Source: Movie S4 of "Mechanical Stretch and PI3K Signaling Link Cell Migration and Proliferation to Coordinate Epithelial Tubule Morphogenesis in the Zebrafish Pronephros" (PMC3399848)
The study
The authors film and stain the pronephros (embryonic kidney) of zebrafish embryos and larvae to ask how collective migration of the tubule epithelial cells, cell stretch and cell proliferation relate to each other. They use drugs, mutants, surgical obstruction and a computer model.

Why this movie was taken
It is one of three recordings made after different times in the PI3K inhibitor LY294002 (immediately, 24 h, 48 h). This is the 24 h one, at 30 µM. The fish is an ET11-9 transgenic, anaesthetised and mounted in agarose, filmed between 2.5 and 3 days post-fertilisation. The single grey channel is GFP, which marks pronephric epithelium (the paper mostly calls the ET11-9 domain distal tubule, but one legend says proximal; the segment shown here is not certain). Some skin cells can also express GFP. Head is to the left. Each frame is a flattened confocal stack; 28 frames, 20 min apart, about 9 h. No scale bar or printed clock.

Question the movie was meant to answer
How do the pronephric epithelial cells behave, and do they change position, after about 24 h in the inhibitor?

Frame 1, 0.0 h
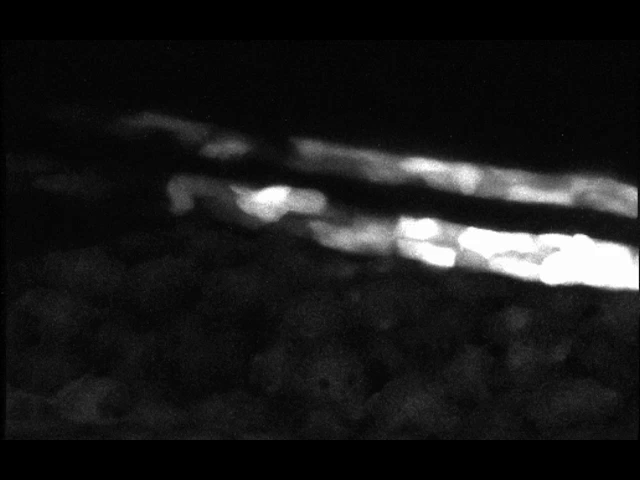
The pronephros is a pair of epithelial tubes running along the trunk, and the two GFP-marked strands tapering toward the head are probably the left and right tubules. Each is normally a single layer of polarised, tightly joined cells around a lumen, which modifies filtrate from the glomerulus and passes it back toward the cloaca. Earlier zebrafish work showed that these cells also migrate collectively toward the head, against the direction of flow, while staying joined as a working epithelium, and that this folds the proximal tubule into a hairpin (PMC6131511) while the distal tubule lengthens. PI3K commonly supports the leading-edge protrusion and actin turnover that such crawling needs. In other epithelia it also helps cells enter the division cycle (PMC3324366), so about 24 h in LY294002 could limit crawling, the supply of new cells, or both.

At this moment the epithelium is still organised as tubes. In the brighter strand, cells lie edge to edge in paired rows with sharp borders, so the inhibitor has not made the tissue fall apart. GFP varies strongly from cell to cell, giving natural landmarks for tracking. Headward, the labelled cells are sparser and dimmer, with a bright cluster and a hooked cell ahead of the continuous stretch. Those gaps may be unlabelled or out-of-plane tubule rather than breaks, and some outliers could be skin cells. The dim rounded shapes below are probably yolk or overlying skin. One frame cannot show migration.

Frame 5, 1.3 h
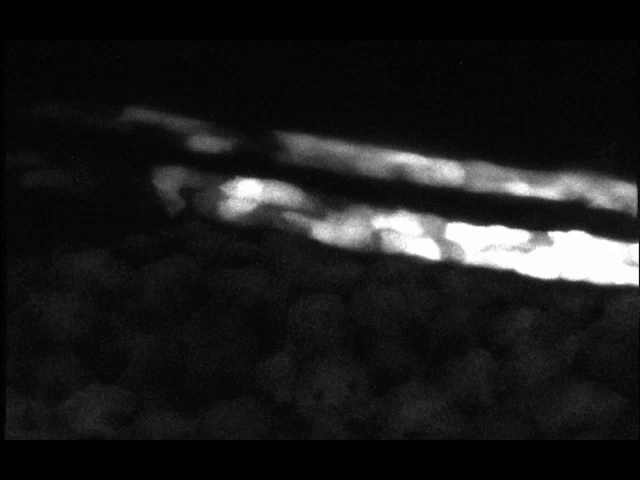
Both tubules shift headward over this interval, and within the brighter one neighbouring cells also move relative to each other, so the epithelium is still active after about a day in LY294002. The dim cells below slip slightly the other way, toward the tail, mostly in the first hour. Drift of the body would therefore hide part of the advance rather than produce it, and a slight roll would move cells across the tubule, not along it.

The relative changes are further evidence of cell movement. Two bright paired cells begin with their fronts level, then one gains on its partner and the border between them turns oblique. Just ahead, a dimmer cell draws out into a narrow headward point. The bright cluster ahead of it broadens into two lobes.

These changes suggest cells reshaping and shifting along shared junctions, probably through basal crawling, although neither protrusions nor actin are labelled. The strands remain cohesive and no division is clear. Residual PI3K activity or PI3K-independent motility could explain this, but without a control the speed cannot show how much the drug slows it.

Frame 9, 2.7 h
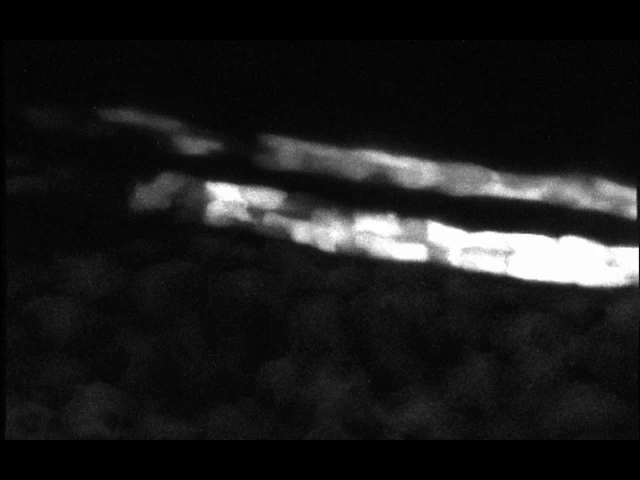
The tubule cells keep advancing headward in LY294002, and individual cells are now clearly out of step. The bright cluster moves early, then its front almost holds from about 2.0 h, while the hooked cell ahead opens into a broader, headward-reaching lobe and the cells behind keep advancing. Drift of the fish would not let one cluster pause between moving neighbours, and the dim cells below hardly shift at all in this interval. This strengthens the case for real migration.

In the bright pair, the lagging cell catches up and the fronts are level again, so their earlier offset was a temporary lead rather than a lasting exchange of position. The pointed cell becomes blunter as it closes on the cluster. Behind that point, its edge facing the other tubule puts out two short spikes at 1.7 h, replaced by a rounded bulge by 2.0 h; these could be brief protrusions, or overlap in the flattened stack. Farther back, a dim wedge narrows to a thin border, probably as neighbours close over or beside a weakly expressing cell, although saturation hides detail there.

Junctions presumably remodel while holding the epithelium together; the drug has not abolished movement.

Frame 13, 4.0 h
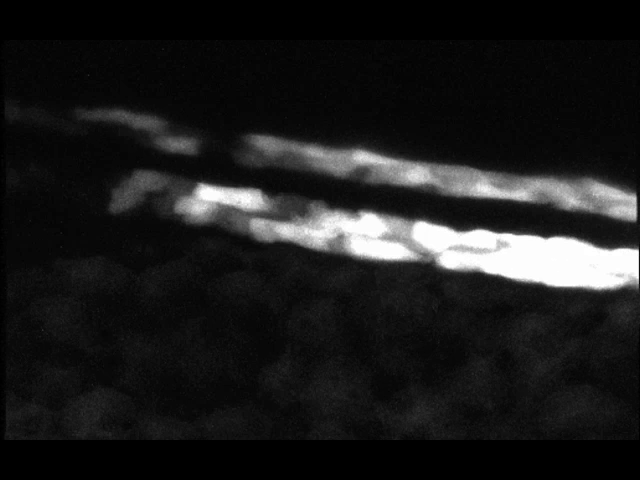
The tubule cells go on advancing headward, and the cluster that had stalled now starts again, but its two lobes move separately. The lobe farther from the other tubule draws in its rear from about 3.0 h, then carries its front well ahead. Its partner lags and shortens, so their level fronts become clearly staggered. Because the lobe's rear follows its front, this looks more like a cell sliding past its neighbour than stretching, though tilting within the flattened stack could contribute.

The bright pair falls out of step again. One cell moves headward while the front of the other hardly does, and a dark slit opens in front of the laggard by 3.3 h and widens. The slit is probably a weakly labelled neighbour rather than a tear, since the strand stays continuous.

Stop-and-go motion with shifting neighbours fits active crawling coupled through remodelling junctions, persisting under LY294002. The other tubule advances too while the dim cells below stay put, so the fish is not sliding headward. No division is clear.

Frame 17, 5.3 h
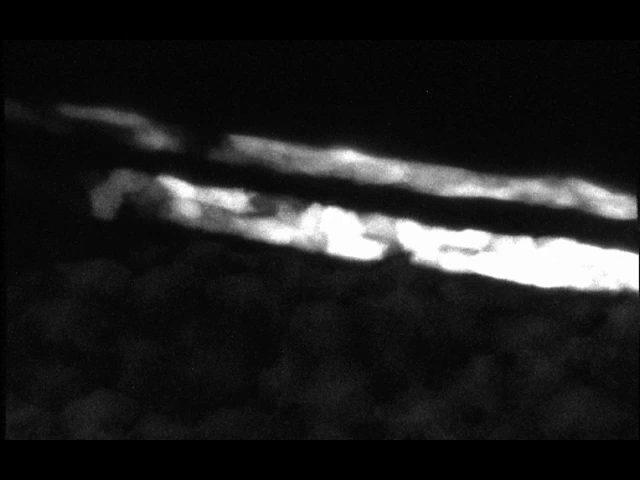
The tubule cells keep moving headward under LY294002, and the staggered cluster now reverses its order. The lobe nearer the other tubule, which had lagged, reaches well ahead while its partner's front hardly moves apart from a dim tip at 4.7 h that does not last, so it overtakes. Its front advances more than its rear, by about half as much again, so this lead combines forward movement with elongation, probably headward extension with the rear following more slowly. As in the bright pair earlier, a lead within the cluster is temporary: neighbours take turns rather than follow a fixed leader.

Farther back, the bright pair compacts. The laggard now advances, its rear tip drawing forward faster than its front, its partner becomes rounder, and the dark slit fades to a faint patch by 5.3 h, probably because the cells close over a weakly labelled neighbour. Behind them the notch widens, but a dim cell still bridges the strand, so the epithelium appears continuous. The rounding could precede division or reflect crowding; no division is visible.

Both tubules still advance while the dim cells below hardly move, so the fish as a whole is not sliding headward, although a pull on the tubules from farther along cannot be excluded.

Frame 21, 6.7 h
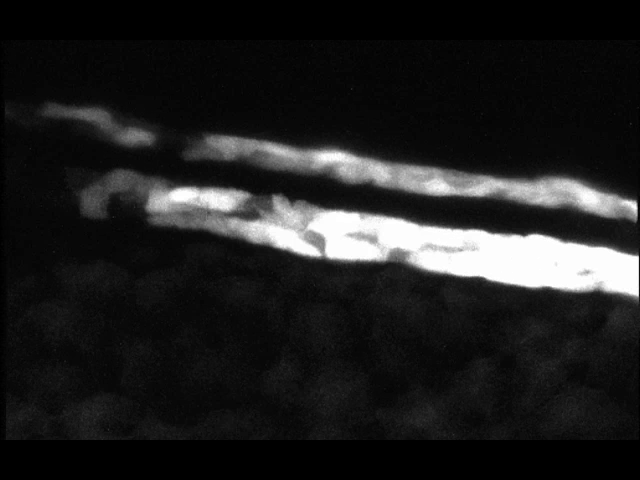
The tubule cells keep moving headward in LY294002, but the bright pair has mostly stalled while cells behind it press up. The pair's lower cell stays nearly in place as the cells to its rear and the other tubule advance, which shared drift cannot explain. The notch behind the pair closes to a small dim patch. Ahead, the faint patch left by the earlier slit sharpens into a dim wedge by 6.0 h and grows, probably the same weakly labelled neighbour exposed again as cells shift.

In the cluster, the leading lobe gives up its lead by pulling back. Its tip beside the other tubule is farthest forward at 5.7 h, then withdraws toward the tail by about half of that tubule's width within 20 min and farther by 6.7 h, while its rear stays almost still, so the lobe shortens from the front. The partner's side creeps on, so the fronts are level by 6.0 h and that side leads by 6.7 h. A real retraction of an overstretched front would look like this; tilt in the stack could add to it. The pair's rounding does not lead to a visible division; its upper cell reaches slightly forward and flattens instead, so crowding now looks likelier.

Two edges hint at crawling. The hooked cell extends a thin headward process at 6.0 h that is largely gone by 6.3 h, and cells just ahead of the pair develop a finger-like border. These may be protrusions, but the process appears only once, and overlap in the flattened stack could shape the border.

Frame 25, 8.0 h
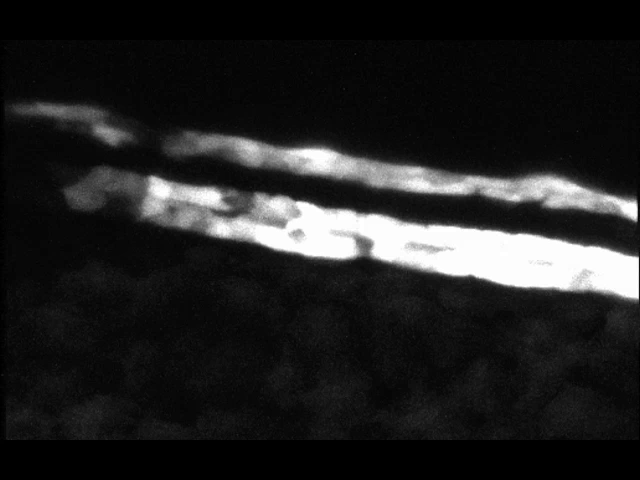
The pair's lower cell, stalled earlier, resumes its headward advance under LY294002, so its stop was a pause rather than loss of motility. Its rear moves up mainly after 7.0 h, and the dim wedge ahead shrinks to a small rounded patch as its bright border meets the row in front. Behind it, the notch closes by 7.0 h, but a dim gap reopens and spans to the outer edge by 8.0 h. Because GFP still fills it weakly, it is more likely a low-expressing cell exposed between shifting neighbours than a tear.

In the cluster, the lobe that pulled back re-extends along the side of the other tubule by about that tubule's width and draws level with its partner, whose front barely advances. The cluster's front is therefore a straight, blunt border by 8.0 h, and since the cluster's rear also moves up, the cluster as a whole shortens from foremost edge to rear. The hooked cell moves on and its hollow partly fills. The finger-like border also smooths out, fitting transient protrusion or passing overlap.

Extension, withdrawal and re-extension of one lobe suggest that cells move unevenly while their contacts remodel. The other tubule also advances while the dim cells below hardly move; no division is clear.

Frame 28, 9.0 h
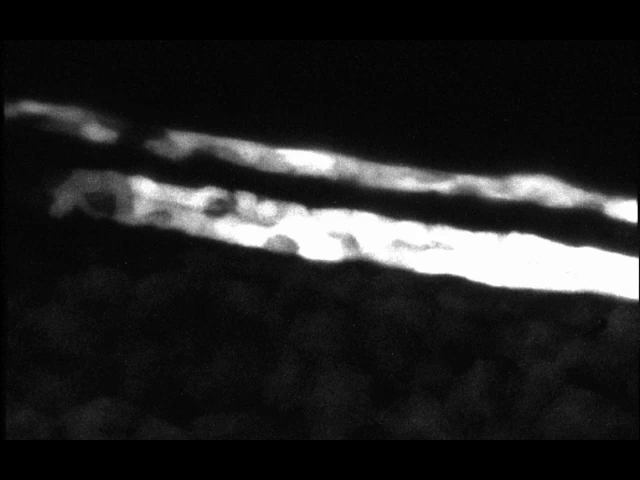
The tubule cells are still advancing headward as the recording ends, so about a day in LY294002 has not abolished their motility. The cluster's front moves on, now on both sides, and the hooked cell ahead thins into a ring around a reopened hollow, with a narrow headward tip that could be a protrusion.

The gap behind the bright pair loses its opening to the outer edge by 8.7 h and becomes a dim oval, supporting a weakly expressing cell rather than a tear. Ahead of it, the small patch almost vanishes at 8.3 h; a larger dim dome then lies at the outer edge, probably the same cell or another resurfacing as neighbours shift.

Behind the cluster, two rounded bodies stand side by side at 9.0 h where one was distinct before. The tailward one sits where the earlier body was, while its neighbour appears in tissue that was dim, so an existing cell rounding up or tilting into view is at least as likely as a division, and no later frame can decide.

The uneven motion implies active rearrangement within a cohesive epithelium, and the dim cells below do not follow it. Whether the drug slows it needs a control.

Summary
The pronephric tubules are cohesive epithelial tubes whose cells, in earlier zebrafish work, crawl collectively toward the head while staying joined around a lumen (PMC6131511). Here, after about a day in LY294002, GFP-marked cells of both tubules advance headward throughout the 9 h, by roughly one-sixth to one-fifth of the field, or about two widths of the brighter tubule. The dim cells below barely move, and what shift they show along the body is toward the tail. Within the brighter tubule the cells are out of step. The headward cluster's front stalls from about 2.0 h, restarts by 4.0 h with one lobe ahead and reverses that order by 5.3 h. The new leader then pulls its tip back from 5.7 h and re-extends by 8.0 h. The bright pair repeatedly staggers and realigns; its lower cell mostly stalls near 6.7 h and resumes by 8.0 h. Dim gaps open and close without the strand separating, so neighbours probably shift over weakly expressing cells. Stop-and-go crawling coupled through remodelling junctions would explain this, although actin, junctions and PI3K activity are unlabelled.

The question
The cells do change position: they keep moving headward as a joined epithelium, with individual pauses, stretching, withdrawals and temporary leads. The 0.0, 2.7, 5.3 and 9.0 h frames show the advance of both tubules against nearly stationary dim cells; 5.3 and 6.7 h show the bright pair stalling while the other tubule and the cells behind advance. Body drift cannot produce that difference, and the only drift seen along the body opposes the advance. The movie therefore clearly shows that motility persists after about 24 h, but only partly describes the inhibitor's effect. The companion recording begun immediately in the drug, at the same stage, also advances by about two widths of its brighter tubule in 9 h. The 48 h one advances by only about half a width or less, but that fish is a day older. This hints that movement fades later rather than by 24 h; different fish, unstated scale and no untreated control of matching age and segment leave the drug's share open. The absence of a clear division is weak evidence, because divisions marked in another companion recording are also hard to recognise.

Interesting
First, leads within the cluster and pair are temporary. Neighbours may take turns stretching and catching up, and one lobe loses its lead by withdrawing its tip toward the tail while its rear stays put. I am fairly confident of the staggering and the withdrawal, less so of their cause, because tilt in the stack could contribute. Mosaic membrane and actin labels, followed in three dimensions, would test it.

Second, the brighter tubule becomes more uniformly bright by 9.0 h while the dim cells below fade slightly, so a general rise in image gain is unlikely. Much of this is bright cells arriving from the tail side, but the headward stretch also seems to brighten as it is followed, while the tail-side stretch does not. Its cells may accumulate GFP as they mature, or brighter cells may overlap them. My confidence is low because of saturation; unsaturated imaging of tracked cells with a constant second reporter would separate these.

Third, the hooked cell broadens, re-forms an arch and ends as a ring around a dim hollow. It may wrap a weakly expressing neighbour or a lumen, or be several cells. The shape change is clear, its meaning a guess; membrane, apical and nuclear markers would decide.

